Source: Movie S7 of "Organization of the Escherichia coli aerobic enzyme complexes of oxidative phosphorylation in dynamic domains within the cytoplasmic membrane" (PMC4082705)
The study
The authors fuse fluorescent proteins to enzyme complexes of aerobic oxidative phosphorylation in Escherichia coli, with the fusions encoded in the chromosome to avoid overproduction, and examine where the complexes are and how they behave in the cytoplasmic membrane of living cells.

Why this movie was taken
It is one of four photobleaching (FRAP) recordings, each of a different strain. If it is Movie S7, the strain is BW25113 cyoA-mcherry: mCherry is fused to the periplasmic C-terminus of a subunit of the cytochrome bo3 terminal oxidase, so brightness reports where that complex is. Live cells, grown in minimal medium at 30°C, are filmed by TIRF microscopy, and part of the cell is bleached with a short pulse of a 405 nm laser. Single greyscale panel. Frame interval, time of the pulse and scale are not given; the authors adjusted each picture for signal to noise.

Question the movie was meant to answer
What happens to the fluorescence in the bleached area and in the rest of the cell after the laser pulse, and over what time?

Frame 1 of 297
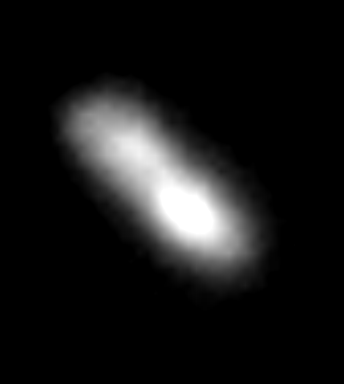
This is a single rod-shaped *E. coli* cell whose cytoplasmic membrane carries its respiratory chain. If the strain is cyoA-mcherry, the signal comes from cytochrome bo3, the terminal oxidase that takes electrons from ubiquinol, reduces oxygen to water and helps build the proton-motive force that ATP synthase uses. Ubiquinol is a small, mobile carrier, so the oxidase need not be fixed beside the dehydrogenases that supply it. The experiment asks whether the oxidase itself moves: bleaching destroys mCherry in one region, and signal can return there quickly only if unbleached complexes diffuse in through the membrane, at the expense of the rest of the cell.

At the start, the oxidase is unevenly distributed in the membrane facing the coverslip. One half of the cell holds an intense patch, set in from its pole, while the other half carries a dimmer, broader signal with a weaker maximum toward midcell. The patch probably marks a domain rich in oxidase complexes, although closer contact with the glass would also brighten it under TIRF, and its saturated core hides how much protein it holds. This is probably the state before the pulse, but one frame cannot exclude that the dimmer half has already been bleached.

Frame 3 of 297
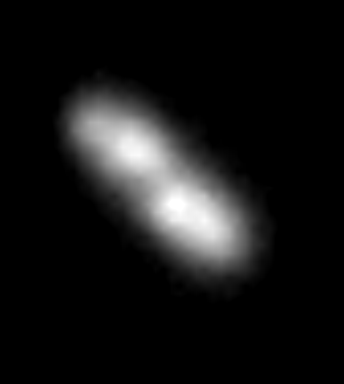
The cell's oxidase-rich domain is changing from frame to frame, and this looks more like complexes rearranging than a bleaching pulse. The intense patch stays compact at first, then loses most of its saturated core and resolves into a strong maximum near midcell and a weaker one toward the pole. The membrane on the polar side dims, then regains part of that loss without a net gain, so the patch has not clearly moved poleward. That half loses about a tenth of its signal over two frames and the other half about a twentieth, probably in part because imaging light bleaches some mCherry. Because the core was saturated, the true loss is larger by an unknown amount.

In the other half, the maximum brightens and then falls back, leaving a somewhat better-defined focus with a dimmer stretch between the two halves. That up-and-down fits small, mobile groups of complexes, but TIRF depth or noise could add to it. No region has gone dark, so the pulse is not evident yet and the dimmer half still cannot be called bleached.

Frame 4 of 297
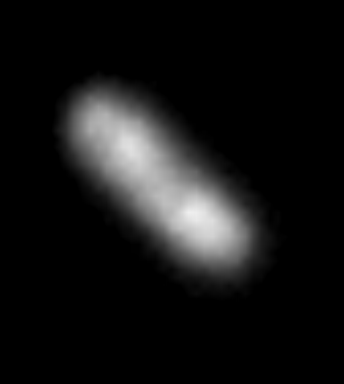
The oxidase signal becomes more evenly spread along the cell within a single frame, as expected if the complexes are mobile in the membrane rather than held in fixed patches. The two maxima in the oxidase-rich half give way to one broader, dimmer maximum between their former positions, and the saturated core is gone. The other half's focus also dims while signal toward its pole rises slightly, so that half keeps its total. At midcell the signal shifts sideways, brightening on one flank and dimming on the other, with no net gain. The dimmer stretch between the halves is less distinct mainly because the peaks beside it fell.

Diffusion of complexes out of the crowded spots would explain the lower peak in the half that keeps its total. In the richer half, which loses some 7%, bleaching by the imaging light probably adds to the dimming. Noise or a change in TIRF depth could contribute to both. The short life of the maxima weakens my earlier idea of a stable oxidase-rich domain. Neither half has selectively gone dark, so there is still no clear sign of the pulse, and this redistribution should not be read as FRAP recovery.

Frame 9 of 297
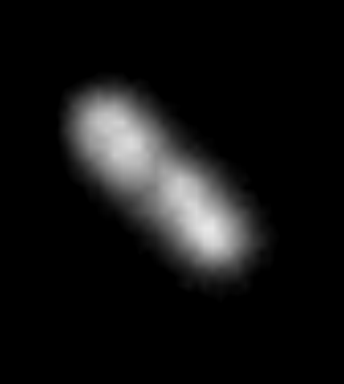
The oxidase complexes keep reshuffling between short-lived crowded spots, with no net drift toward an even spread. In the oxidase-rich half, the single broad maximum stretches along the cell and splits into a spot nearer midcell and one nearer the pole, which then join into an elongated band. The other half's focus brightens to rival it, then falls back as signal fills in toward its pole. Small numbers of complexes diffusing in and out of each spot probably cause this, with camera noise adding to it.

The dimmer stretch at midcell reopens, fills briefly, then returns and deepens, so the evening-out at frame 4 was one swing of a fluctuation. The recurring gap could mean less oxidase there, or membrane curving away from the glass at an early constriction.

Neither half has gone selectively dark, so the pulse is still not evident. The halves now hold nearly equal signal, but without a visible bleach that cannot be called recovery.

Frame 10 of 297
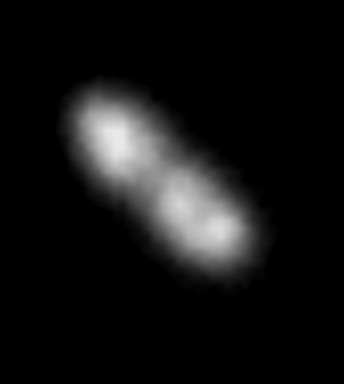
The oxidase signal shifts again without a lasting change: this single-frame step is about as large as the earlier swings, so I read it as more fluctuation rather than a new event. In the half that started richer, the elongated band loses its bright core and separates into two weaker maxima, one toward midcell and one toward the pole, lying on opposite sides of the cell's long axis. The other half's focus becomes compact and is now the brightest spot in the cell. Small groups of complexes diffusing across the membrane, sideways as well as lengthwise, could produce this, but so could photon noise in so few pixels.

The brightest spot has changed halves while the two halves hold nearly equal totals, so "oxidase-rich half" describes only the opening frames, not a lasting property of that membrane. Midcell remains dimmer, which fits either less oxidase there or membrane curving away from the glass. Neither half has gone dark, so the pulse is still not evident, and a bleach would have to exceed these swings to be recognised.

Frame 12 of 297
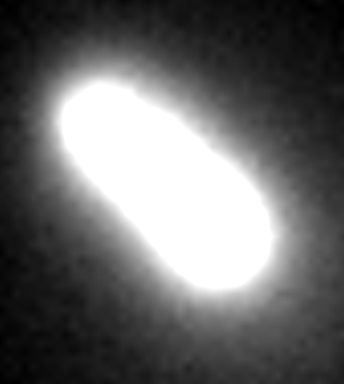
The bleaching pulse has arrived. The cell first disappears for one completely black frame, then the whole cell saturates and the surroundings glow, far beyond the earlier swings. The black frame is probably the imaging light or camera being interrupted for the pulse, because the oxidase cannot vanish and return in one step. A cell cannot make and mature that much mCherry-tagged oxidase so quickly, and diffusion only redistributes what is already in the membrane. The extra light probably comes from fluorescence driven by the intense 405 nm beam, from mCherry and perhaps the cell's own flavins, plus scattered laser light.

Both halves saturate, so the bleached area must be read from the first frames after the pulse. The glow is broader and stronger around the half that began oxidase-rich, which suggests that the beam is centred there. The two halves held nearly equal signal just before the pulse, so the opening frames were pre-bleach and their fluctuations are the baseline for judging recovery. Glare hides any constriction at midcell. Complexes may already be diffusing across the bleach boundary during the pulse, unseen.

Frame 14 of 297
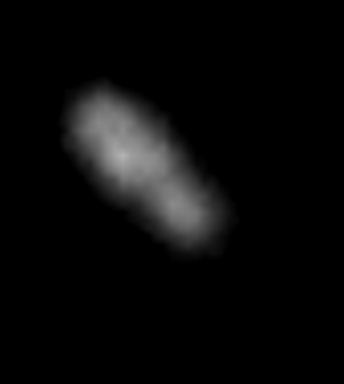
The pulse is over and has left the cell with a lopsided supply of fluorescent oxidase. After one more black frame, the pole of the half that began oxidase-rich is almost dark, while the opposite half keeps a broad signal out to its own pole. The dark half has lost about 70% of its pre-pulse signal and its polar end over 90%, so this is probably bleached membrane in which the oxidase remains but its mCherry no longer fluoresces. Its share of the cell's signal has fallen from about half to 31%, well outside the earlier swings.

The signal falls off toward the dark pole, with a weaker maximum surviving between it and midcell. A soft laser edge could produce this gradient, and so could complexes that crossed the boundary during or just after the pulse. The other half has also lost about 30% and has no saturated core, perhaps from stray 405 nm light or exchange with bleached complexes. This is the starting point for recovery: if the oxidase is mobile, the dark half should gain a larger share of the signal while the other half loses it.

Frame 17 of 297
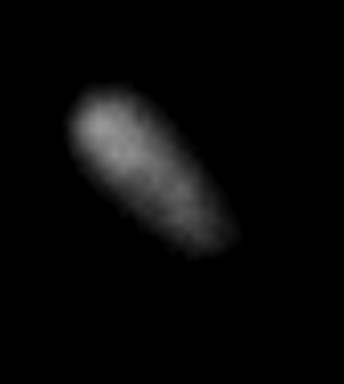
The bleached half has not recovered yet: the cell becomes slightly more lopsided. The weaker maximum left between midcell and the bleached pole fades steadily over these three frames, and midcell dims too. The bleached half loses about a quarter of its remaining signal. The opposite half stays much brighter, although it also dims in the last frame and its strongest signal now lies closer to its own pole.

Some remaining fluorescent oxidase has probably spread within the bleached half, because faint signal now reaches further into the dark pole as the maximum flattens. Spreading cannot explain the whole change, since inflow from the bright half should have raised the bleached half's total. A tail of 405 nm light, a fading glow from the pulse, or bleaching by the imaging light could each add to the loss.

Because the whole cell is fading, recovery is better judged from the bleached half's share of the signal, about 27% now against 31% at frame 14 and half before the pulse. The bright half's shift toward its pole is within the earlier fluctuations, and its dimming alone does not show exchange between the halves.

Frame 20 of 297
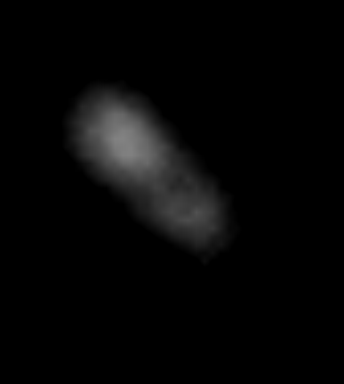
The bleached half still shows no lasting recovery, while the oxidase in the unbleached half keeps regrouping. There the signal gathers into one compact maximum that peaks a frame before this one, then drops abruptly and broadens slightly toward midcell. The half's total does not rise with that peak, which fits complexes crowding briefly together, though noise could also contribute. The total lost at frame 17 does not come back and falls by a further fifth in the last step, so the unbleached half is losing signal for good, probably through bleaching by the imaging light.

In the bleached half, a weak patch near midcell brightens as that maximum peaks, then fades, leaving faint signal nearer the bleached pole. A few fluorescent complexes may be moving poleward, but the gain is too small and brief to call inflow. Both halves dim together in the last step, so exchange between them cannot explain it, and the bleached half's share stays close to a quarter.

Diffusion time grows with distance squared, so local reshuffling can be quick while the imbalance between halves persists.

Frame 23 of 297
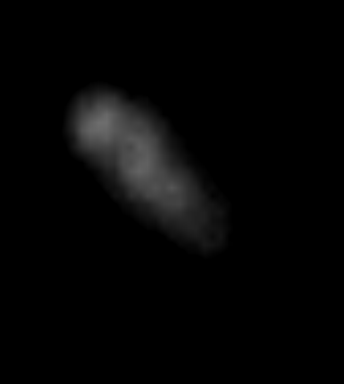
The fluorescent oxidase in the unbleached half spreads out again, and some now bridges midcell, but the bleached half has not clearly recovered. The complexes first crowd into a compact maximum, which then stretches along the cell and separates into a spot near the unbleached pole and a broader, dimmer patch reaching just past midcell. This lowering of the peak with gain on both sides is what diffusion would produce, although noise adds to the exact pattern.

The dim gap at midcell has filled over the last two frames. Inflow should reach the membrane next to the bleach boundary first, so this may be an early sign of exchange between the halves. However, midcell filled and reopened before the pulse too, and the membrane nearer the bleached pole has dimmed as its weak patch faded. Signal beyond midcell could therefore be surviving complexes wandering back from that patch rather than newcomers. Only a lasting gain in the bleached half would settle it.

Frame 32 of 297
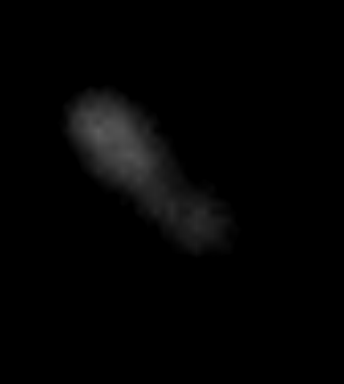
The bleached half makes another short-lived gain, but the imbalance between the halves persists. Over the first few frames, the fluorescent oxidase just past midcell extends toward the bleached pole and forms a broad, weak patch, as complexes diffusing poleward would. That signal then fades, and the half ends with only a faint patch near its pole, slightly brighter there than at the start. The bridge across midcell I noted at frame 23 has thinned again, so it was not the start of steady inflow.

In the unbleached half, two maxima merge and separate repeatedly, then flatten into a dimmer, broader band. Its loss is not matched by a gain in the bleached half, so bleaching by the imaging light is probably lowering the whole cell's signal, and could mask slow exchange. The oxidase appears mobile locally, yet net transfer between halves remains unproven. The recurring dim midcell still fits either little labelled oxidase or membrane curving from the glass.

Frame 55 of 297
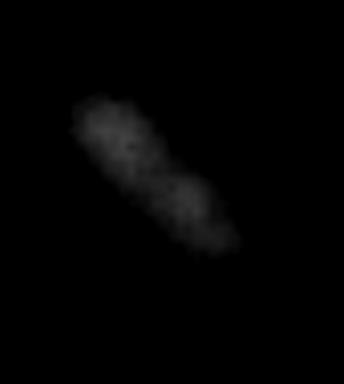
The bleached half now gains a lasting share of the cell's fluorescent oxidase, the first change that outlasts the flicker. Its share rises from about a quarter to between a third and 45%, and stays near 37% at the end. The signal rises first just past midcell and then further toward the bleached pole, until a maximum there approaches the unbleached half's near frame 40. That order fits unbleached complexes diffusing in through the membrane. The gain in brightness itself does not last: the half doubles by about frame 40, then fades almost to where it began. The unbleached half loses more, and that keeps the cell more even than at frame 32.

This strengthens the case for net transfer that I called unproven. It is not a clean exchange, however: the unbleached half also brightened by about a quarter as the bleached half first rose, so a change in excitation or TIRF depth probably lifted the whole cell, though that alone would not change the shares so much. Between frames 40 and 44 the unbleached half then lost nearly half its signal and the bleached half only a quarter, as exchange plus general bleaching could produce. Midcell fills and thins again, which argues against a lasting barrier to the oxidase there.

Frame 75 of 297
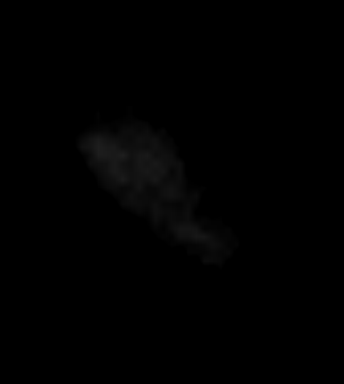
The bleached half makes no further net gain, and the whole cell loses nearly two thirds of its fluorescent oxidase signal. The maximum just past midcell first lowers and spreads toward the bleached pole, as diffusing complexes would, and that half briefly holds over 40% of the signal. Its share then swings down to about a fifth near frame 69, rebounds to over 40% within five frames as signal returns near its pole, and ends at a third. In that rebound the bleached half more than doubles, then both halves drop sharply together. Meanwhile the unbleached half remains brighter and its maximum shifts toward midcell.

The cell therefore ends no more even than at frame 55, but still more even than just after the pulse, and signal keeps reaching the once-dark pole. Both support some net transfer that has stalled short of an even split. Such fast swings could come from few remaining complexes moving together, or from noise and changing TIRF depth. Exchange cannot explain the joint losses: steady bleaching by the imaging light probably lowers the trend, with fluctuating excitation adding the abrupt steps. The ragged outline at the unbleached pole probably means too little signal, not a change in cell shape.

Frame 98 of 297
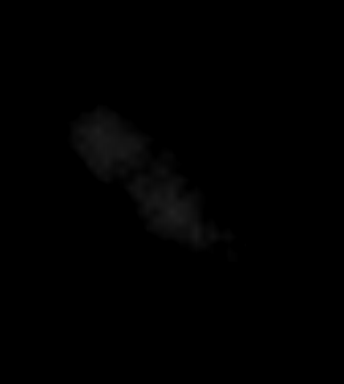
The fluorescent oxidase remains unevenly shared: the bleached half holds a little over a third of the signal on average, much as before, so mixing between the halves has not visibly advanced. The unbleached half first regains a maximum near midcell, which flattens within a few frames, and later carries its strongest signal near its own pole. The bleached half brightens beside midcell, where its peak rivals and briefly exceeds the other half's, but the spot is narrow and the half's total stays lower. At the end the peaks match while the split is about 42 to 58.

The whole cell does not fade further here and even brightens for some frames. Bleaching cannot do that, so excitation, TIRF depth or noise must be moving the total. The half's share stays well above the quarter seen after the pulse, which still favours some net transfer, although few fluorophores remain and the swings are large. The tip of the bleached pole stays weak, either because mixing is incomplete or because the dim pole falls below the display's cutoff.

The dim gap moves, from the bleached half to midcell and finally into the unbleached half. That weakens my earlier suggestion of a constriction at midcell: a fixed fold should stay put, whereas chance clustering of a few mobile complexes, or noise, would wander.

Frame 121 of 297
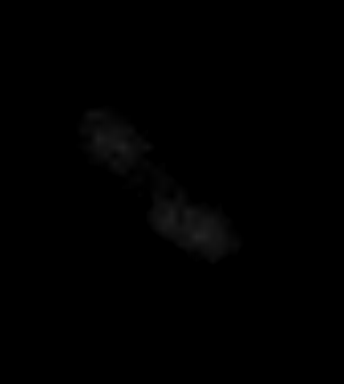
The two halves become about equally bright by the end, but mainly because the unbleached half fades, not because the bleached half gains. The bleached half's total is nearly the same at the end as at the start. The unbleached half brightens sharply, to almost three times the bleached half near frame 110, then loses about three quarters of its signal over the next eleven frames. If every mCherry were fading alike, the bleached half should have fallen too, so inflow of labelled complexes may be offsetting its loss. Changing TIRF depth or uneven excitation along the cell could give the same result.

Within the bleached half, the oxidase signal moves outward: it collects near the bleached pole, weakens, then returns there as a broad patch in the last frames. The pole is then about as bright as the unbleached one, so the poor mixing I suspected at that tip looks less likely. The rise of the unbleached half is not matched by loss elsewhere, so transfer alone cannot explain it; chance clustering of few complexes, noise or TIRF depth must contribute.

Midcell thins again at the end, after being continuous earlier, which again argues against a fixed barrier there.

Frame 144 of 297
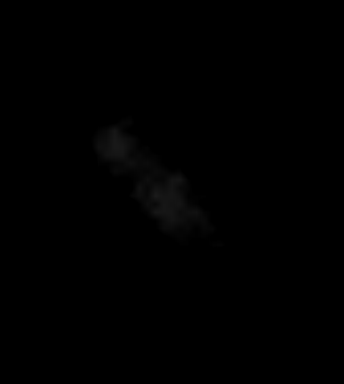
The few oxidase complexes that still fluoresce are seen mostly in the once-bleached half, at only 1 to 4% of the cell's pre-pulse brightness. The unbleached half almost vanishes in a single frame and returns within a few, while the bleached half fades far less. Irreversible bleaching cannot explain that return. A change in focus, tilt or excitation, or mCherry blinking, is more likely. For about seventeen frames the bleached half then carries around two thirds of the signal, out to its pole, before the strongest signal shifts to midcell. The interval ends with a broad patch at midcell and a compact one in the unbleached half, and the halves about even.

Diffusion can only even out the two halves on average, so this long excess in the bleached half is not further recovery. The display's cutoff probably exaggerates it, because it removes most from whichever half is dimmer. Wandering complexes and noise would add to the swings.

Both outermost tips have dimmed, so the weak bleached pole is probably not incomplete mixing: membrane there curves away from the glass, and its faint signal is easily lost below the cutoff. Midcell, often the dimmest stretch before, is now among the brightest, further evidence against a fixed constriction or barrier there.

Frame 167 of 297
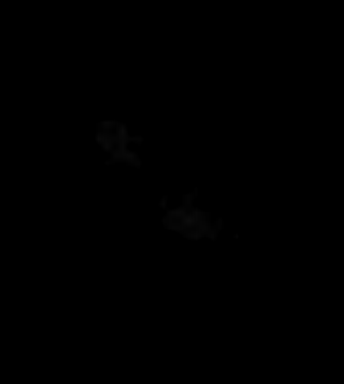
The cell has lost nearly all its visible mCherry, so the oxidase complexes can barely be followed any longer, though they are probably still in the membrane with bleached tags. The unbleached half goes first, leaving a weak patch in the bleached half, and within five frames that is gone too. The cell is then invisible for about eight frames before faint patches return toward both ends. Bleaching by the imaging light probably sets the long decline, but irreversible bleaching cannot explain the return. Changing excitation or TIRF depth, mCherry blinking, or noise around the display's cutoff could.

The two halves end similarly weak, as expected if labelled complexes have mixed, but shared fading would look much the same, so this adds little evidence for transfer.

Midcell is now dark while signal survives nearer both poles, the reverse of frame 144. So close to the detection limit, this gap does not show a constriction or a barrier to diffusion.

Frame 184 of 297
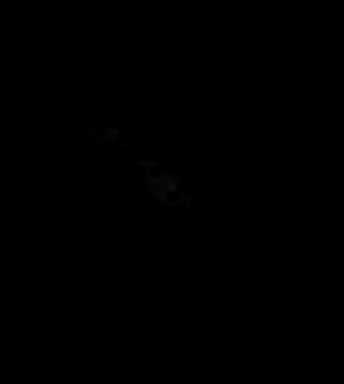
The oxidase shows no new lasting change: the few complexes that still fluoresce sit at the detection limit, so this stretch says almost nothing more about exchange between the halves. Faint patches in both halves brighten slightly, nearly vanish within a few frames, and return in different places. By the end the largest patch lies at midcell, with a smaller one toward one pole. Wandering complexes could contribute, but the ragged, sometimes hollow patches look more like noise crossing the display's cutoff, and mCherry blinking may add to them.

Signal reappearing at midcell supports my reading that the dark gap at frame 167 was neither a constriction nor a barrier. The steep loss has levelled off, probably because little mCherry is left to bleach; a faint background from the cell's own fluorescence could also set this floor. The oxidase itself is probably still in the membrane, carrying bleached tags.

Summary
Cytochrome bo3, if this is the cyoA-mcherry strain, takes electrons from ubiquinol, reduces oxygen and helps build the proton-motive force. Mobile ubiquinol can link it to distant dehydrogenases, so the oxidase need not stay beside them. From frames 1 to 10, the oxidase signal formed crowded spots that merged, split and moved between the cell halves, as small groups of diffusing complexes could produce, while each half kept about half of the total. The pulse came at frame 12, between two black frames. At frame 14 one pole was nearly dark: its half had lost about 70% of its signal and the other half about 30%. The bleached half's share stayed near a quarter through frame 33, rose to about 38% over frames 39 to 60, and then wavered around a third to frame 112 while the cell faded. The halves matched only around frames 113 to 121, at about 4% of pre-pulse brightness, mainly because the unbleached half faded. From about frame 149 the cell was invisible or flickering at the detection limit. The oxidase itself was probably still there, carrying bleached tags.

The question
The movie answers this partly. After the pulse the bleached half held 31% of the cell's signal, then about 25% for some twenty frames. It rose to about 38% some 25 to 45 frames after the pulse, roughly half of the way back to its pre-pulse 49%. In a separate movie of unpulsed cyoA-mcherry cells, one half's share stayed between 44% and 56% for 300 frames, so ordinary flicker is unlikely to explain the change. Fading below the display's cutoff would have lowered the weaker half's share. This fits labelled complexes diffusing between halves over tens of frames. Recovery was in share only: the half's brightness doubled between about frames 33 and 40, then fell again. The unbleached half did not fall as the other first rose, and the later equality, in a cell near the cutoff, is weak evidence. A recovery rate or mobile fraction cannot be trusted, and without the frame interval I cannot give seconds.

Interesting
1. The oxidase formed short-lived crowded spots before the pulse (frames 1–10). They could be transient clusters or chance encounters of few complexes. In other work on *E. coli*, the related cytochrome bd sits in mobile domains about 100 nm across, and other respiratory complexes form separate, similar domains [PMC4276291]. I am moderately sure the pattern changed, but unsure that clusters exist here. Single-molecule tracking, with fixed cells and a freely diffusing membrane protein as controls, would test this.

2. The unbleached half had already lost about 30% in the first frame after the pulse (compare frames 10 and 14). Complexes may have exchanged across the boundary during the pulse and the black frames around it, or stray 405 nm light may have bleached them. I am confident of the dimming, not its cause. Repeating the pulse on fixed cells would separate these: dimming there could not come from diffusion.

3. The dim gap near midcell came, went and moved (frames 10, 98, 144). This argues against a fixed constriction or diffusion barrier, with moderate confidence before the signal became too weak. A second-colour membrane dye would show whether the gap reflects less oxidase or membrane lying further from the glass; bleaching one side of visibly dividing cells would test for a barrier.

